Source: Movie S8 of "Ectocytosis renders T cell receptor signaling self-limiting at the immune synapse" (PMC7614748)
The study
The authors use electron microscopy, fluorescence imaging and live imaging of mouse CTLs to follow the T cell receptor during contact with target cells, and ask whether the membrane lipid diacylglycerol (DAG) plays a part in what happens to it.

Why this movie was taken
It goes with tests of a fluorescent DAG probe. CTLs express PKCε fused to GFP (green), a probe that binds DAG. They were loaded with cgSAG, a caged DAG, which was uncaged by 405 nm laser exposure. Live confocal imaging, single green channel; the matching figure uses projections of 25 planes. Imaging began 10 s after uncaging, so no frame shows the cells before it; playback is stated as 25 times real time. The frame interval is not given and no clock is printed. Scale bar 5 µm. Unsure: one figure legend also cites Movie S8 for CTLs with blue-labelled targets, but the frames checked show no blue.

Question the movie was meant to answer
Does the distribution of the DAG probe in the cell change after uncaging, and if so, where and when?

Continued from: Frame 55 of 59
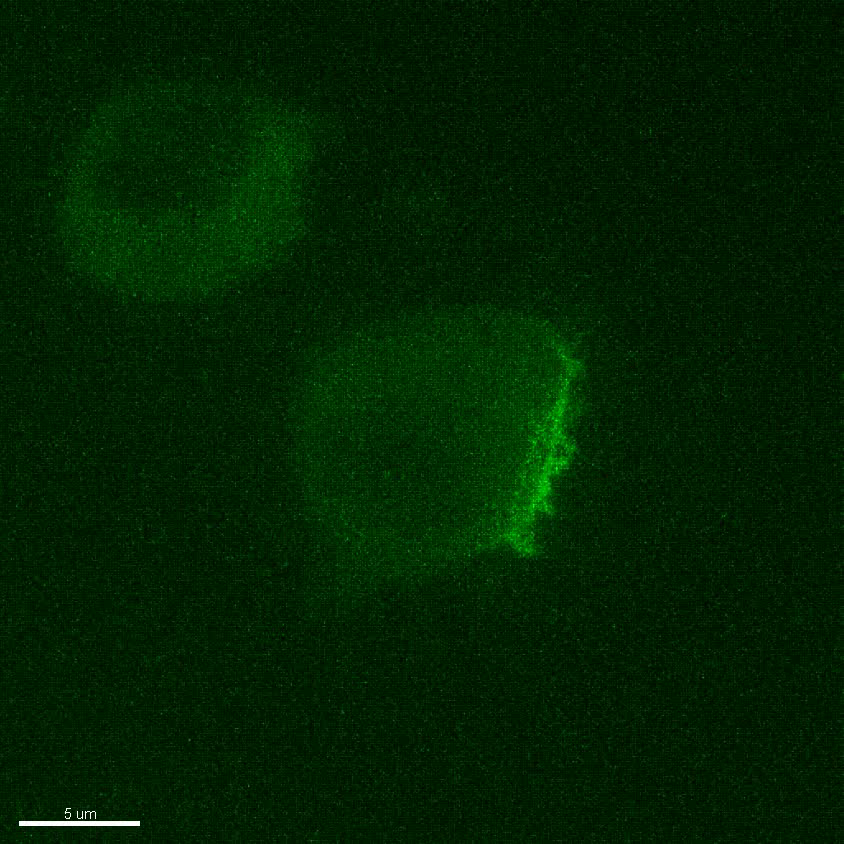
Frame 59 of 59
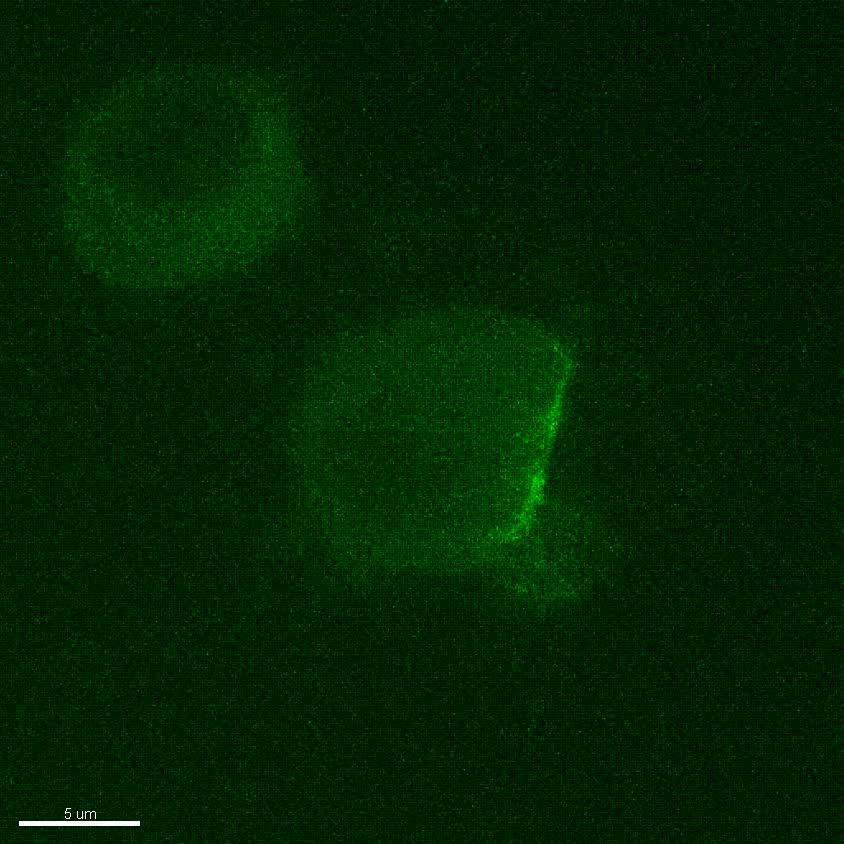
The central CTL ends the movie with its DAG probe still on the same flank, now in membrane that has largely smoothed out and holds much less of it. The short outer projections shrink and PKCε-GFP narrows from a ragged band to a nearly straight line about 8 µm long, curving inward at its lower end. The flank's signal above the cytoplasm drops by about 40%, while the cytoplasm brightens by about 5% and the neighbour's does not. This fits ruffles flattening into membrane seen edge-on, with some probe probably returning to the cytosol as DAG is consumed.

At the lower corner, the bright knob thins into a projection, then spreads outward into a faint lobe about 4 µm across. Actin growth probably drives it. Its weak, patchy signal suggests that little concentrated probe moved with it, and the line persists across its base.

The neighbour rounds further, its probe still diffuse. Overall, the probe shifts from mostly cytosolic to one flank, first clearly at frames 7 to 8, and stays there while the folds turn over. Local uncaging or contact with an unlabelled cell could explain the site; neither can be tested here, and no labelled vesicle is seen to separate.

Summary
DAG is a membrane lipid made by PLCγ1 after T cell receptor signalling. It recruits C1-domain proteins such as PKCε, so PKCε-GFP should leave the cytosol for membranes where DAG is accessible. Here, light releases caged DAG and bypasses the receptor. No clock is given; frame 1 is about 10 s after uncaging. If this movie plays at the same 5 frames per second worked out for its companion Movie S9, frames are about 5 s apart.

At frame 1 the central CTL holds its probe mostly in the cytosol. The probe lights up a small flank protrusion at frame 7, fills a 3 µm hook by frame 10 and forms a band about 5 µm long by frame 14. The band lengthens to about 10 µm by frame 24 while the cytoplasm dims. Probe on the flank peaks near frame 27 and again near frame 41, then falls to about a quarter of that second peak by frame 59, with a small rebound around frame 51. From frames 24 to 55 the labelled membrane opens into loops, inward lines and doubled sheets, then closes up again, probably shaped by actin. It ends as a nearly straight line about 8 µm long. The cytoplasm is dimmest near frame 52 and then brightens by about 7%. The neighbouring CTL loses its early puncta and keeps its probe diffuse while it moves and rounds up.

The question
The movie answers this partly. The probe's distribution does change in the central CTL: it is cytosolic in frames 1 to 6, first concentrates at one flank at frames 7 to 8 (probably about 40 s after uncaging), builds up until about frame 27 (probably a little over 2 min), and remains there, much weaker, at frame 59. Signals elsewhere are weak or brief. From frames 14 to 28 the brightest cytoplasm loses about 18% while the neighbour's stays level, which alongside gain at the flank supports recruitment. The change in cell shape makes the amount uncertain.

The movie does not show that uncaging caused this. It has no frame before uncaging, no unexposed control and no record of which cells received light. Only one cell responds clearly, although the matching figure's legend describes DAG at ruffling plasma membrane as representative of more than 30 cells. Without a membrane marker, local DAG cannot be fully separated from folded membrane. The brightest pixels saturate around frames 21 to 38, so the first peak is underestimated.

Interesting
1. The probe stays on one flank although DAG diffuses readily in membranes. The CTL may be pressing against an unlabelled cell, with receptor signalling adding DAG there; in Movie S9 the same probe gathers where a CTL meets a labelled target. Uncaging may instead have been local, or DAG kinases may fence the pool in, as DGKα does at the T cell synapse (PMC5126041). Lobes spread outward past the flank at frames 39 and 59 without meeting an obvious obstacle, which weakly argues against a firm contact. Confidence: high for polarity, low for cause. Test: label all cells, map the uncaging area, and inhibit PLCγ1 or DGKα.

2. The labelled membrane repeatedly folds and flattens (frames 24 to 55) without a vesicle visibly separating, whereas in Movie S9 the same probe marks discrete particles outside the CTL. The loops could be ruffles starting to form macropinocytic cups: mouse T cells ruffle and macropinocytose (PMC6954116), and DAG and a phorbol ester act in this process in macrophages (PMC4310286). No closed vesicle is seen, so ruffles may simply look brighter. Confidence: high for folding, low for DAG's role. Test: fast volume imaging with a membrane dye, a fluid tracer, a probe that cannot bind DAG, and actin inhibitors.

3. Flank signal falls by about 70% from frame 41 while the neighbour dims only about 5%, so bleaching alone is unlikely. DAG kinases may be consuming DAG, and the late cytoplasmic gain fits some probe release. That gain is small beside the loss, so unfolding, focus or the way depth was projected may also contribute. Confidence: high for the fall, low for its cause. Test: measure membrane-to-cytosol ratios across whole cells, with and without DAG kinase inhibitors.

